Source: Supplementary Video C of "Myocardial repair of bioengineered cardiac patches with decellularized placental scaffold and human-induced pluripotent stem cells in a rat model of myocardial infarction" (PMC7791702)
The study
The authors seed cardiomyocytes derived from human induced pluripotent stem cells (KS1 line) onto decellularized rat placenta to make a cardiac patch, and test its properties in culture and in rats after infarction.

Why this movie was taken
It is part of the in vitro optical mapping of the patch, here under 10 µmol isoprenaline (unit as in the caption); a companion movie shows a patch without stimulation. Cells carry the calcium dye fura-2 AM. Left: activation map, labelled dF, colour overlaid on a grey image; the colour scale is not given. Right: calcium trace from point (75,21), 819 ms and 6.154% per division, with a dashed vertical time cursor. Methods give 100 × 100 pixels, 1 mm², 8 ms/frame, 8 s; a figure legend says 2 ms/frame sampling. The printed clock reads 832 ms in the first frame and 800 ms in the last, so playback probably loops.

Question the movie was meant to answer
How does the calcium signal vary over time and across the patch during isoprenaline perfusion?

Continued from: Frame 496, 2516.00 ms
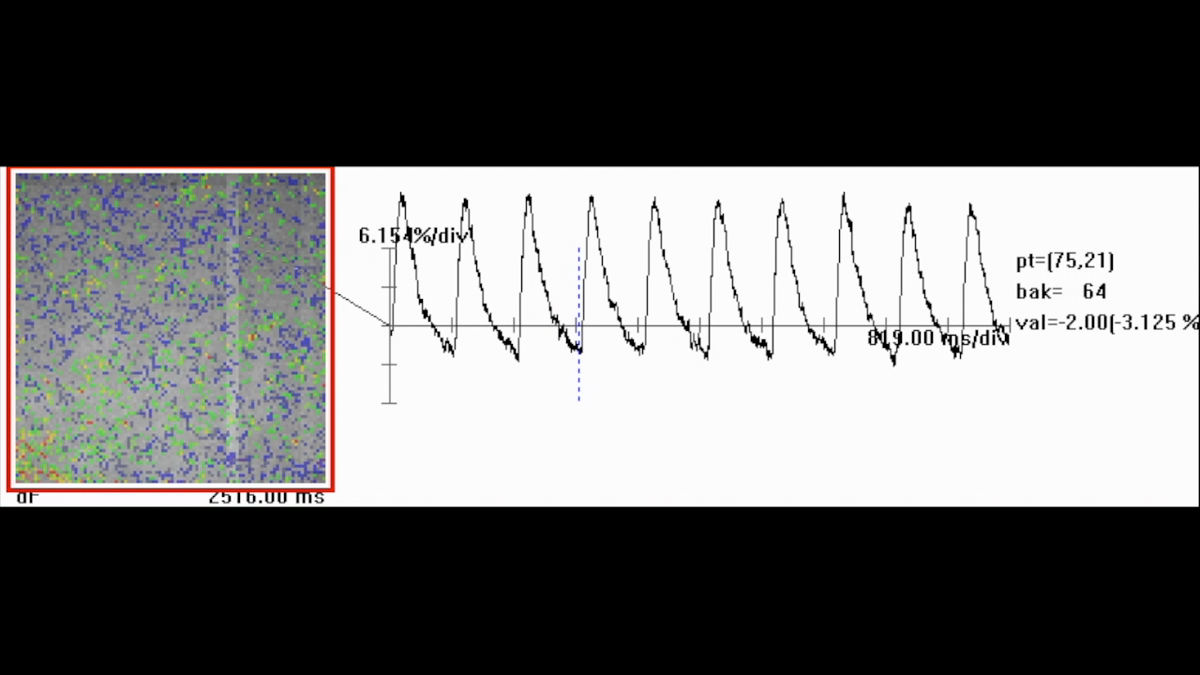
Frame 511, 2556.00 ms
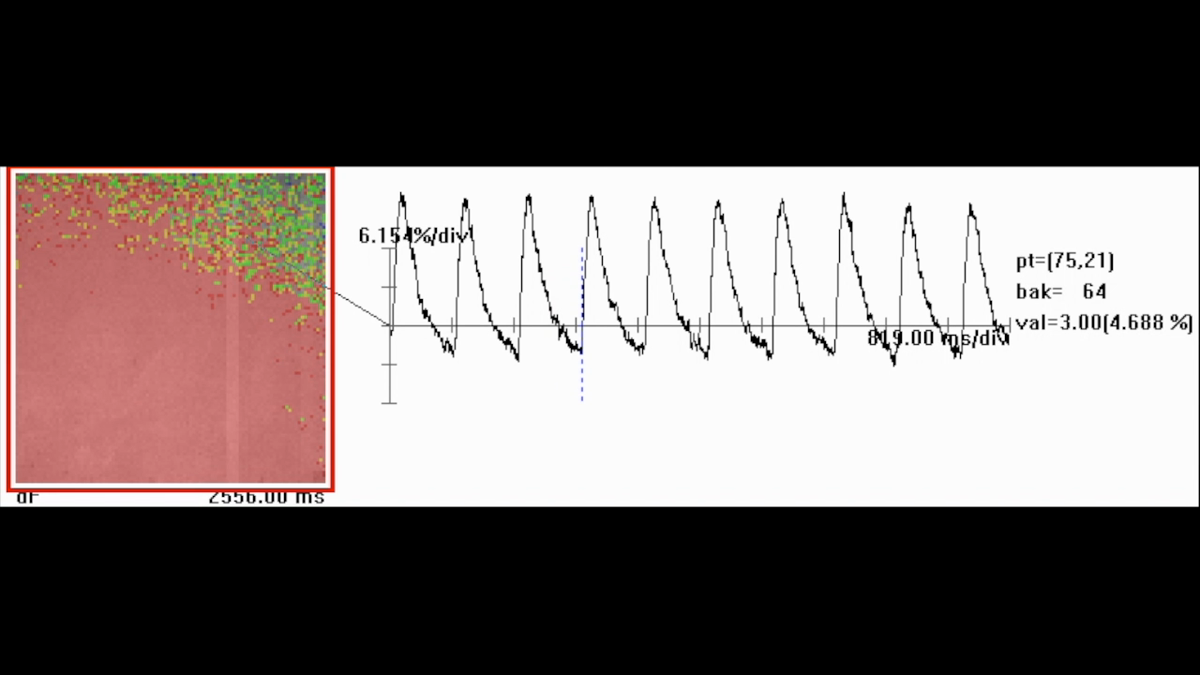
The fourth beat sweeps the patch as a coupled wave, with each group of cardiomyocytes releasing calcium as excitation reaches it. From the small leading-corner cluster, fully raised dF covers about a third of the field by 2536 ms, or nearly half with its mixed border. By 2556 ms only cells toward the opposite corner and along the far edge lag.

At 2536 ms the front bows outward, lying 0.6–0.7 mm from the leading corner along both sides and the diagonal if the field is 1 mm wide. That shape suggests the source, or the site where excitation enters, lies close to that corner, although uneven coupling could also bend the front. It covers roughly 0.4–0.5 mm in each 20 ms, so conduction stays near 20–25 mm/s without visible block.

Cells at the sampled point remain at their trough (−6.3%) at 2536 ms, then reach 4.7% at 2556 ms. The front stands where it did in beat three about 835 ms earlier, and the sampled cells again respond as it arrives. Rate and conduction delay therefore repeat closely, probably through stable gap-junction coupling.

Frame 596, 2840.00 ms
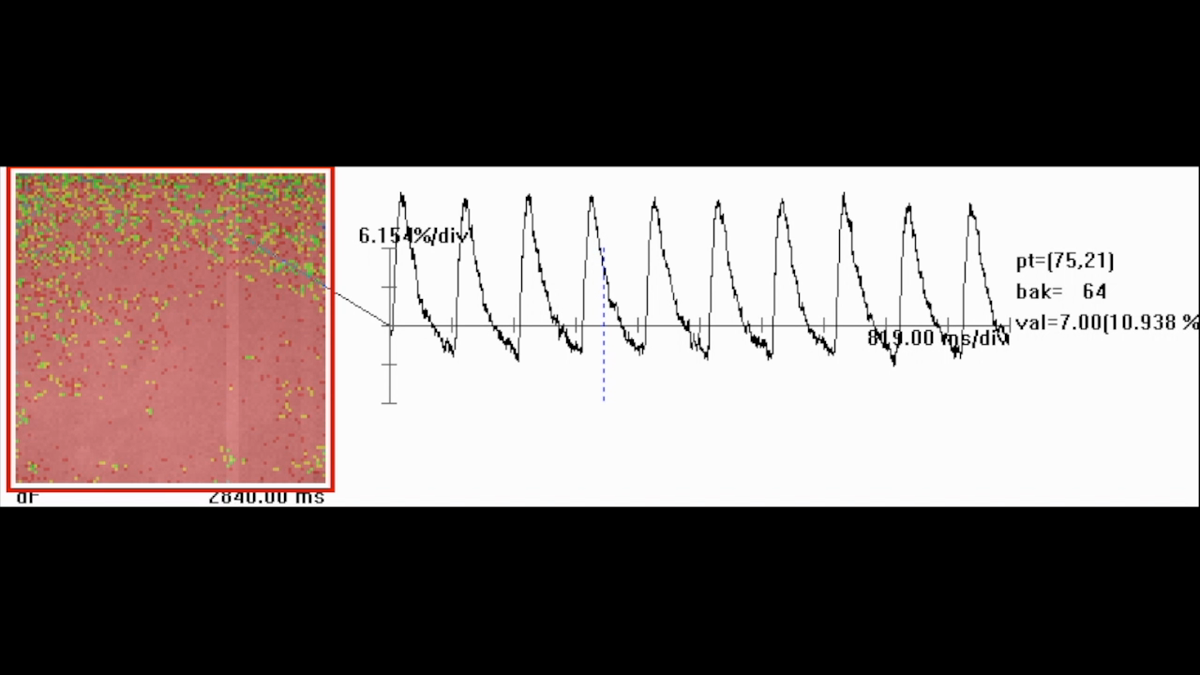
The cardiomyocytes complete the fourth release and turn to clearance, now about halfway through at the sampled point. Raised dF covers nearly the whole patch by 2596 ms, with only a few cells near the corner opposite the origin lagging, and is uniform by 2636 ms.

Calcium at the sampled point climbs from 4.7% to 23.4% between 2556 and 2636 ms, then falls to about 10% on the plotted trace by 2840 ms. The 7.8% reading at 2756 ms is probably noise. The similar height to beats two and three suggests that SERCA refills the sarcoplasmic reticulum comparably each cycle, so release is neither depleted nor growing under the drug.

Signal loss again begins along the far edge, as a band by 2796 ms. By 2840 ms, cells along both flanks are dropping out to a similar degree while central and lower tissue holds. The flank nearer the origin fired earlier yet recovers barely sooner, so the pattern follows place more than activation time, through unequal clearance or dF size.

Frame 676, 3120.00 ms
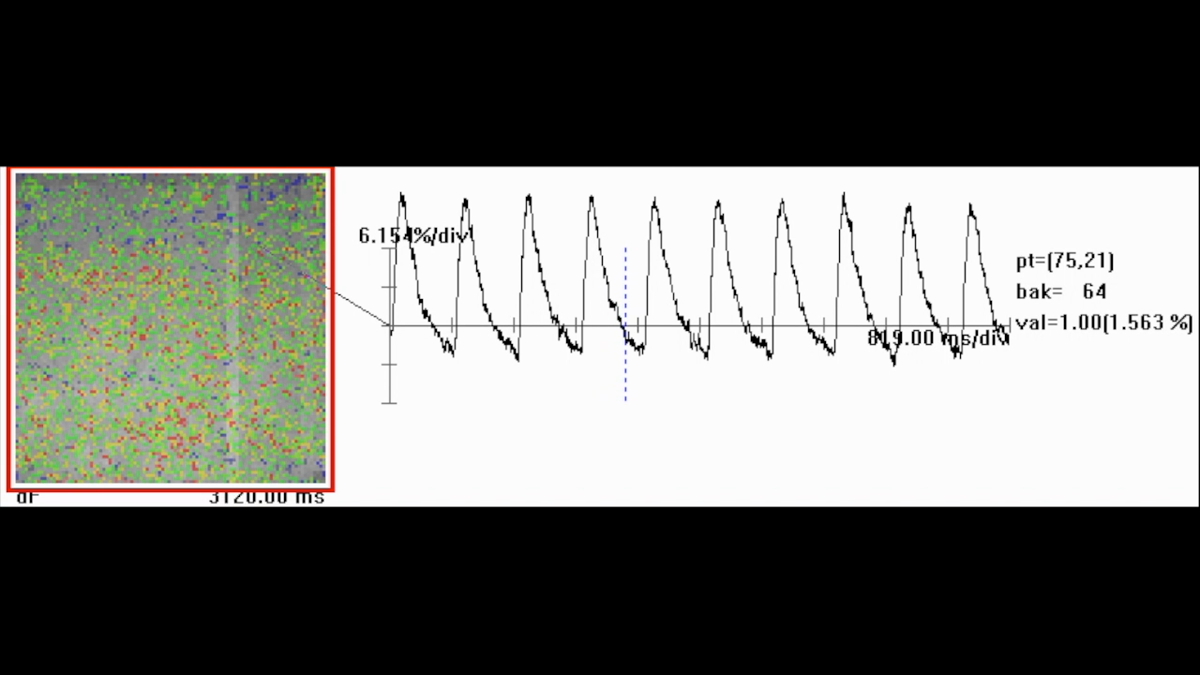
The cardiomyocytes carry the fourth beat from mid-clearance into early diastole, with calcium removal slowing as its level falls. At the sampled point, the plotted trace drops from about 10% to just below zero, the steeper part over by roughly 2900 ms. Readings of −3.1% and then 3.1% are scatter around that decline. SERCA and the sodium-calcium exchanger probably slow as they have less calcium to move, much as in beats two and three.

Across the patch, raised dF breaks up diffusely from the far edge inward, and low values gather there by 3120 ms. Around 2920–2940 ms both flanks have lost about half their high signal, ahead of the lower central tissue, which keeps the densest remnant at 3120 ms. The two flanks match although one was excited earlier, so a short head start hardly matters here; regional clearance or dF size probably dominates.

No coherent early release appears, with the leading corner due to fire in about 230 ms if the rhythm holds.

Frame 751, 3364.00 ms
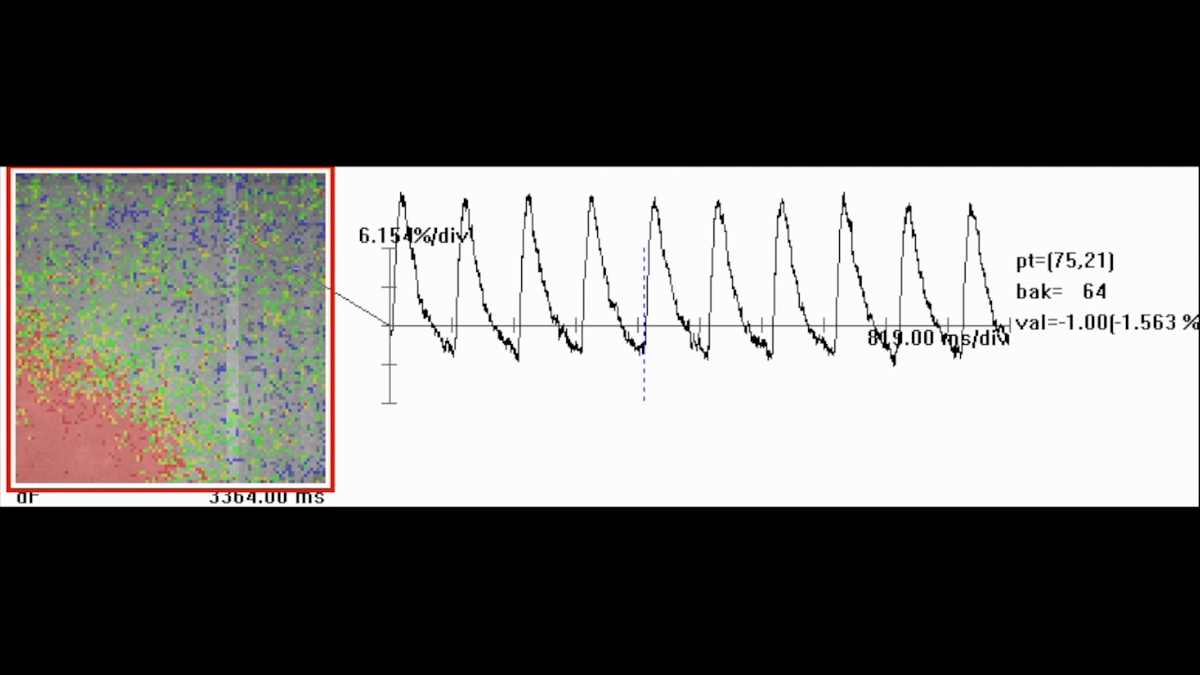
The cardiomyocytes finish diastole and the fifth beat starts on schedule from the same corner. Residual dF in the lower central tissue and along the flank nearer the origin fades by about 3284 ms, and low values then spread through the patch. At the sampled point, the plotted trace slips about 3% to its trough and nearly levels, again suggesting that clearance is nearly balanced by calcium leak and entry.

Between 3344 and 3364 ms, cells in the leading corner release calcium, and the bowed front reaches roughly 0.4 of the way along one adjoining side and half along the other. Cells at the sampled point are still at their trough. The front lies about 0.2 mm short of its 2536 ms position in beat four, 828 ms earlier. At its measured speed it would match some 8 ms later, so the cycle is close to 836 ms and the rhythm holds.

The leading corner itself was at low dF at 3324 ms, with no visible slow rise. In some pacemaking cardiomyocytes, small late-diastolic releases help drive firing. Here they could be lost in noise, or excitation may enter from outside the field.

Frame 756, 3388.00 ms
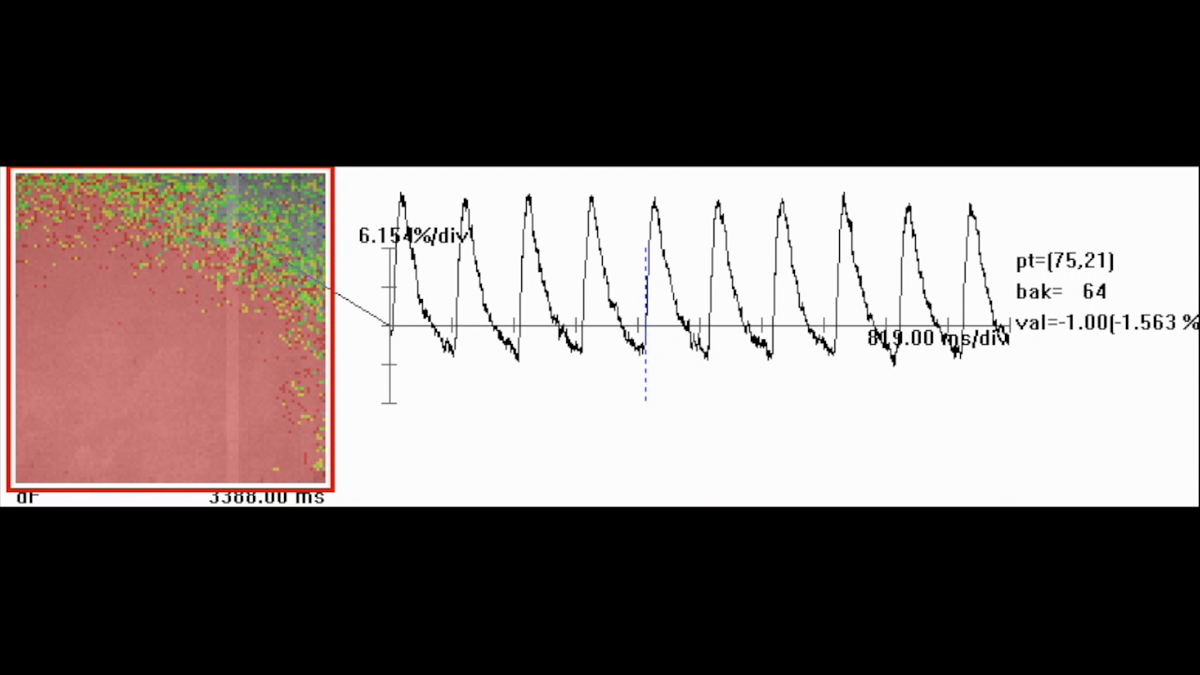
The fifth beat takes most of the patch, with cardiomyocytes releasing calcium in turn as excitation reaches them. In 24 ms the front advances from about halfway along the sides to leave only cells near the opposite corner, along the far edge and thinly down the adjoining flank incompletely activated. It gains roughly 0.4–0.5 mm if the field is 1 mm wide, again near 20 mm/s. Behind it, raised dF is continuous, with no sizeable silent island, so gap-junction coupling probably bridges the mapped cells without visible block.

The far edge lags more than the flank, although both lie across from the origin. Slower local conduction could explain this, as could smaller dF in that dimmer tissue.

The sampled cells lie within the mixed border, with the cursor at the foot of their upstroke. Their reading is unchanged at −1.6%, against 4.7% at this stage of beat four, a difference within the noise that does not establish a longer conduction delay.

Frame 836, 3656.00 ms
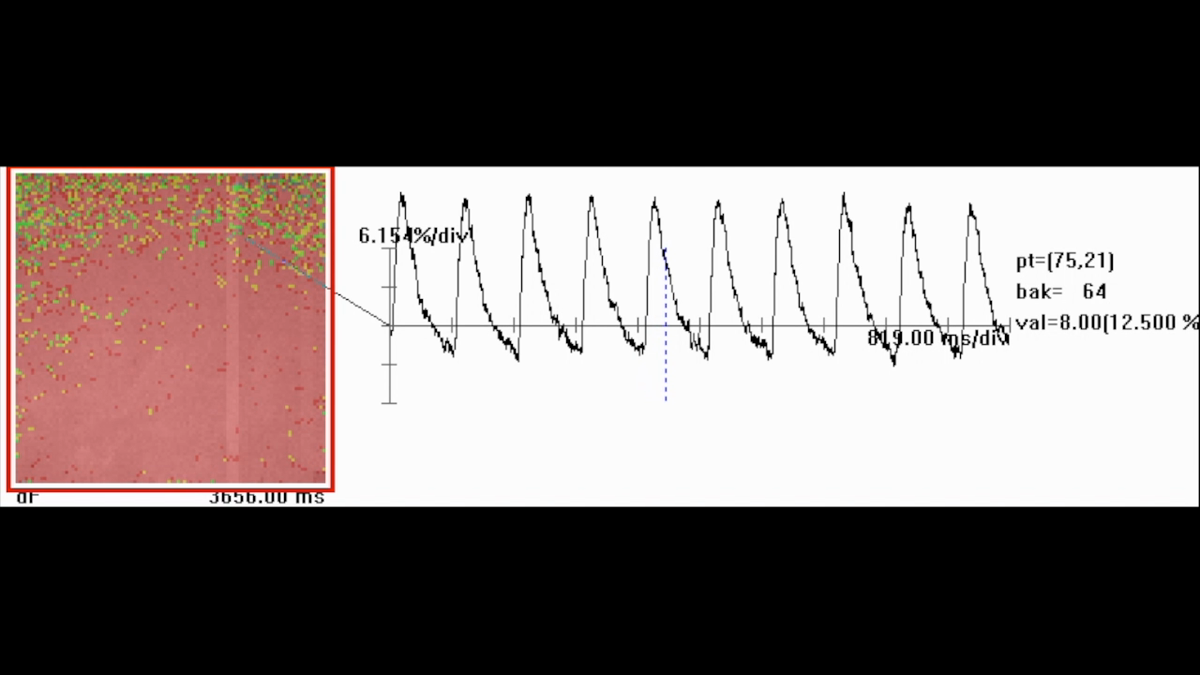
The cardiomyocytes complete the fifth release and go into clearance, with release faster than removal. At the sampled point, the plotted trace climbs from its foot to about 20% over roughly 100–120 ms, peaking near 3500 ms. L-type entry triggering ryanodine receptors would give such a rise, with release and dye response spread over several tens of milliseconds. The 21.9% reading at 3428 ms lies above that curve, and the 15.6% and 14.1% that follow lie below it, so these are noise. The trace then declines to roughly 11% by 3656 ms, with 7.8% and 12.5% readings scattered around it.

This gradual upstroke may explain the broad mixed border. At about 20 mm/s, cells caught 20 ms apart in their rise would lie some 0.4 mm apart.

By 3428 ms only scattered cells toward the opposite corner lag, and the far edge has joined, so its delay reflects no lasting conduction failure. Signal loss then starts near both ends of that edge and fills it by 3656 ms, with sparser drop-outs on both flanks. The leading corner still largely holds its signal, so early activation alone cannot set recovery order. Unequal dF or clearance probably contributes.

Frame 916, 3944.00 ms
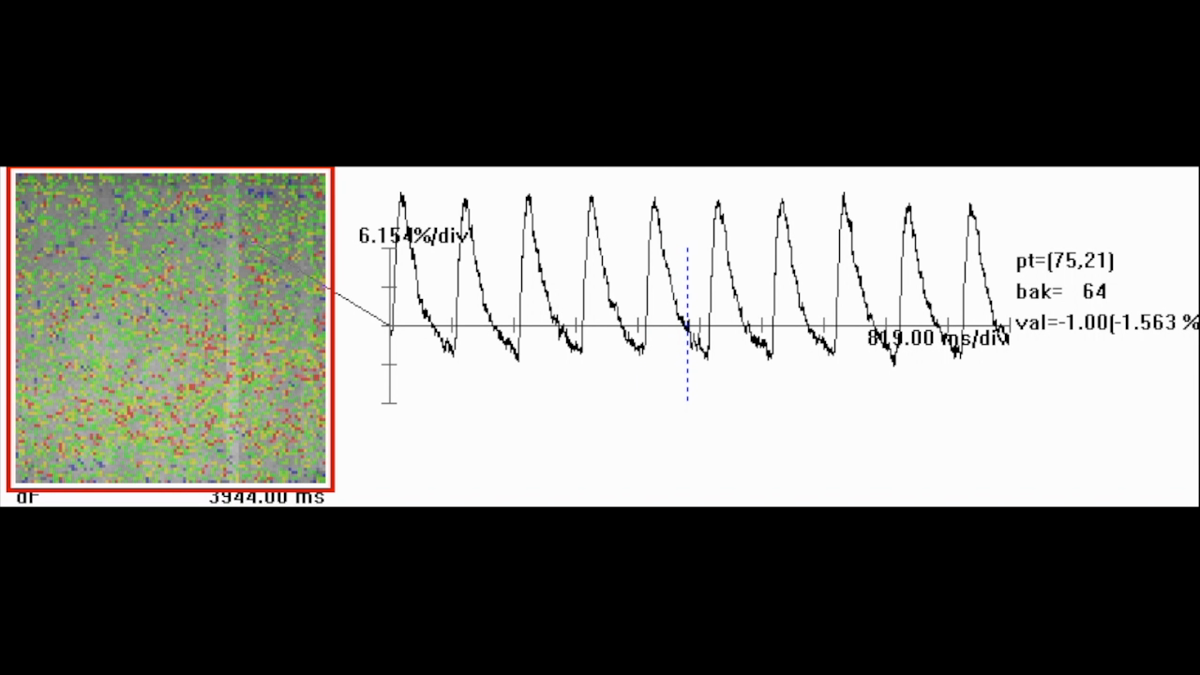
The cardiomyocytes carry the fifth beat from mid-clearance into early diastole, repeating the earlier two-stage decline. At the sampled point, the plotted trace falls steeply from about 11% to near zero by roughly 3840 ms, then stays close to zero through 3944 ms, still above its trough. Readings over the last 120 ms lie between 0% and −1.6%, except one of −6.3%, and scatter around this slow tail, probably because SERCA and the sodium-calcium exchanger have less calcium to move.

Across the patch, raised dF breaks up from the far edge inward, with drop-outs on both flanks and the near edge by 3696 ms. Low values gather at the far edge by 3904 ms, while lower central cells keep scattered residual signal.

Beat four reached a similar level at 3120 ms, 824 ms earlier, so clearance is neither visibly quickening nor slowing. Any isoprenaline effect on phospholamban is therefore probably steady at this timescale, though an absent effect would look the same. No coherent early release appears.

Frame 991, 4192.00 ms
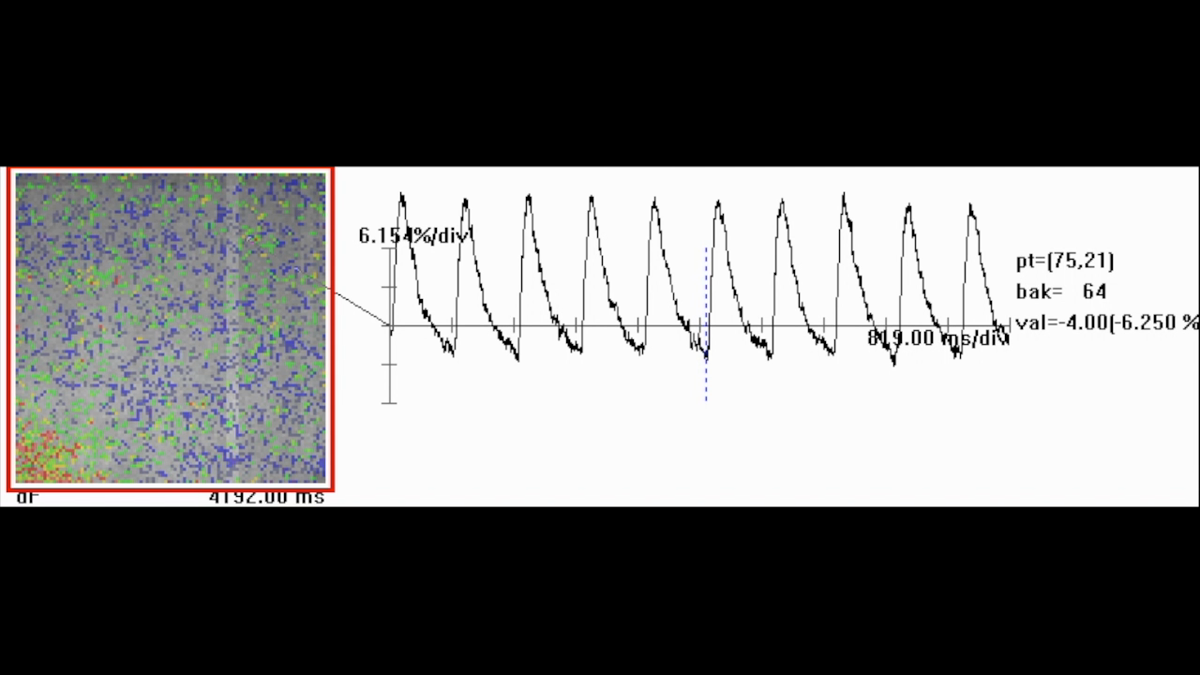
The cardiomyocytes finish diastole, and the sixth beat starts in the same leading corner. At the sampled point, the plotted trace slips from near zero to its trough, while readings from −7.8% to 3.1% scatter around it. Residual dF fades throughout, with low values first clearest at the far edge.

By 4148 ms, low values are about as dense in the central and lower tissue, which usually holds its signal longest. Reaching the trough as fully while also holding the highest values weakly favours larger dF there, rather than simply slower clearance.

The leading corner is still quiet at 4148 ms, but by 4192 ms its cells have released calcium across roughly a quarter of each adjoining side. Cells at the sampled point are still at their trough. At 3364 ms, 828 ms earlier, the front had gone farther. That follows from a cycle near 836 ms, which makes this frame about 8 ms earlier in its beat; it is no sign of a delayed beat or slowed spread.

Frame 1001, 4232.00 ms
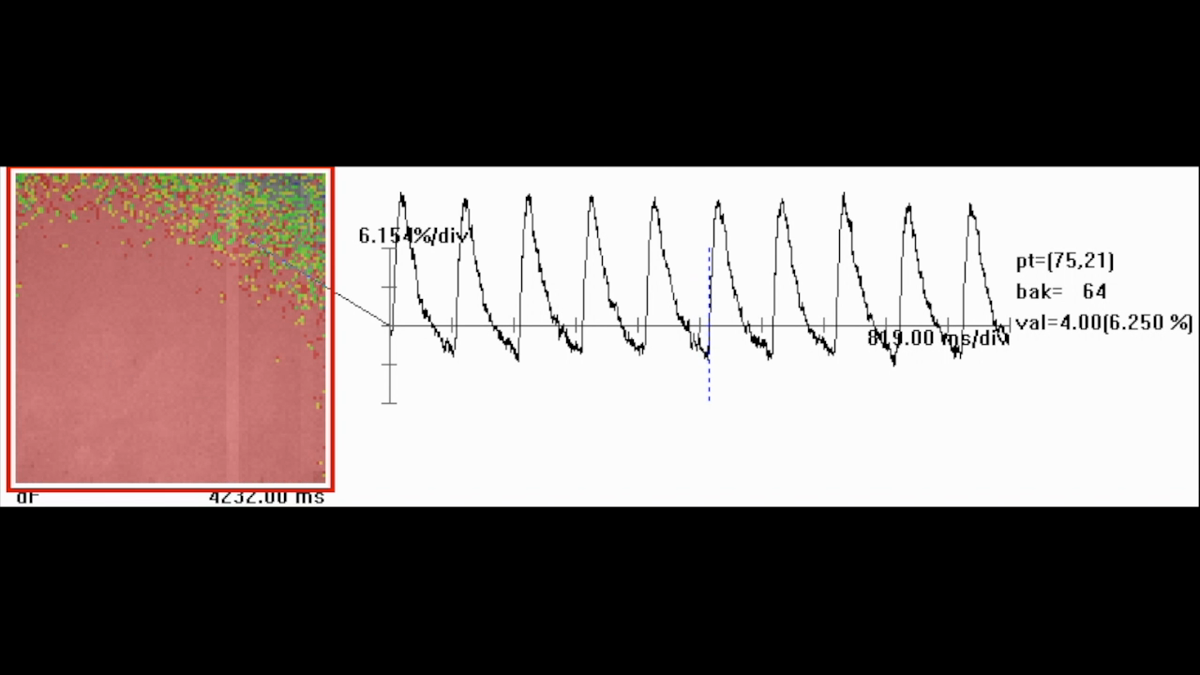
The sixth beat sweeps the patch at the usual pace, as cardiomyocytes fire in turn outward from the leading corner. Dense raised dF grows from about a quarter of each side adjoining that corner to roughly 0.7 of one and 0.85 of the other by 4212 ms. By 4232 ms only cells along the far edge and toward the opposite corner lag.

The front gains roughly 0.4 mm along the diagonal from 4212 to 4232 ms if the field is 1 mm wide, so conduction stays near 20 mm/s. The beat follows the fifth by about 838 ms at matched front position, so pacemaker timing repeats to within a few milliseconds.

At 4212 ms the front reaches farther toward the opposite flank than toward the far edge, which again fills last. Earlier beats show the same asymmetry. Conduction may be slower in that direction, although the dimmer tissue could still exaggerate the lag.

Cells at the sampled point rise from −6.3% through −3.1% to 6.3%, entering their upstroke as the front arrives, presumably as calcium entry triggers ryanodine-receptor release.

